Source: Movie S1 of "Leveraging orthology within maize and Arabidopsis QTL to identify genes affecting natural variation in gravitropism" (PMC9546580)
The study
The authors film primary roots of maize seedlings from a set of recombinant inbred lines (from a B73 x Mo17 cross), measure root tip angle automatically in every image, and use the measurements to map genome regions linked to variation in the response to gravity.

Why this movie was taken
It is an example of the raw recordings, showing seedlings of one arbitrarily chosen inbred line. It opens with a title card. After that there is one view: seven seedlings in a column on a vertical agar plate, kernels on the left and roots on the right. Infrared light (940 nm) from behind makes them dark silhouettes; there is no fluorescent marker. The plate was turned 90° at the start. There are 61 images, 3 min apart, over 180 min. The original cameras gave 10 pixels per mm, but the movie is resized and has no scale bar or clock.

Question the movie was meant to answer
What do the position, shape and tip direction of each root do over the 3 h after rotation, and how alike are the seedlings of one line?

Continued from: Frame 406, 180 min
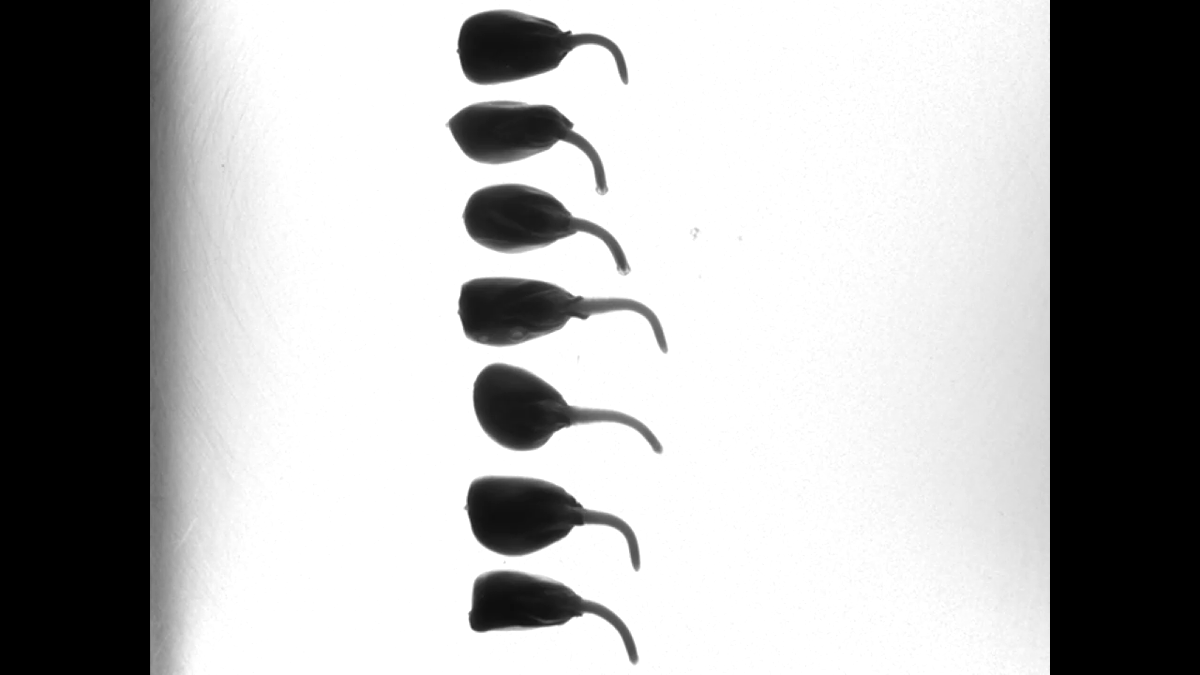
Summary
The maize root cap senses tilt; uneven growth in the elongation zone behind it swings the tip. Work in maize and Arabidopsis indicates that settling amyloplasts redirect auxin to the lower flank, slowing expansion there. This movie shows only the resulting growth and curvature. Times here run from the first seedling image, because the labels count the title card.

At 0 min the seven roots lie nearly horizontal and straight. Turning starts around 20 to 30 min and is obvious in all by 51 min, with tips 20 to 37° below horizontal. Bending peaks at about 1.1 to 1.7° per minute between about 40 and 85 min, pulling tips back toward the kernels. The fifth root stalls near 56° by 80 min and the third near 65° by 87 min, while the seventh comes within about 5° of vertical at 96 min. From about 100 min turning fades. The seventh then opens its bend, the fifth does so briefly (about 125 to 150 min), and the middle root mildly at the end. Elongation continues throughout.

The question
The movie answers this well for shape and approximately for angle. Every root shares one sequence: straight (0 to about 25 min), arching downward (about 30 to 95 min), then elongating with little net turning or some straightening. The siblings agree closely in direction and onset, passing 5° of turn within about 10 min of each other. They differ in starting angle, length, final steepness and late behaviour: at 180 min the tips stand at about 77, 80, 69, 71, 55, 83 and 76° below horizontal, first to seventh. Each gains about 3.5 to 5 root widths in length, with no clear slowing while it bends. Angles carry an uncertainty of a few degrees in this resized movie, and one line with seven seedlings cannot separate genetic from non-genetic variation.

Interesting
First, the seventh root nearly reaches vertical and then gives back about 10° by 180 min, its tip moving outward almost as much as it descends. The bend is opening (fairly sure), possibly by autotropism, nutation or agar contact. In another study untreated maize roots reached about 80° and held it, and straightened when put on a clinostat after bending (PMC7010715). Flank growth maps, longer recordings and clinorotation after bending could help separate these.

Second, the fifth root stops steepening at about 80 min but keeps elongating at the same pace, so turning is uncoupled from growth (fairly sure). Its auxin asymmetry may have faded early, or agar may have resisted it. An auxin reporter in many siblings, on agar and in humid air, would test this.

Third, a translucent bead grows at two tips. The third root has a pale rim from the first image and a clear bead by about 60 to 84 min; the second gains one only after about 110 to 140 min, when it is already steep. It could be cap mucilage with border cells, or water (low confidence at this resolution). A bead is unlikely to be what stalls turning, because the fifth root stalls first without a comparable one. Close-up imaging with a mucilage stain would identify it.

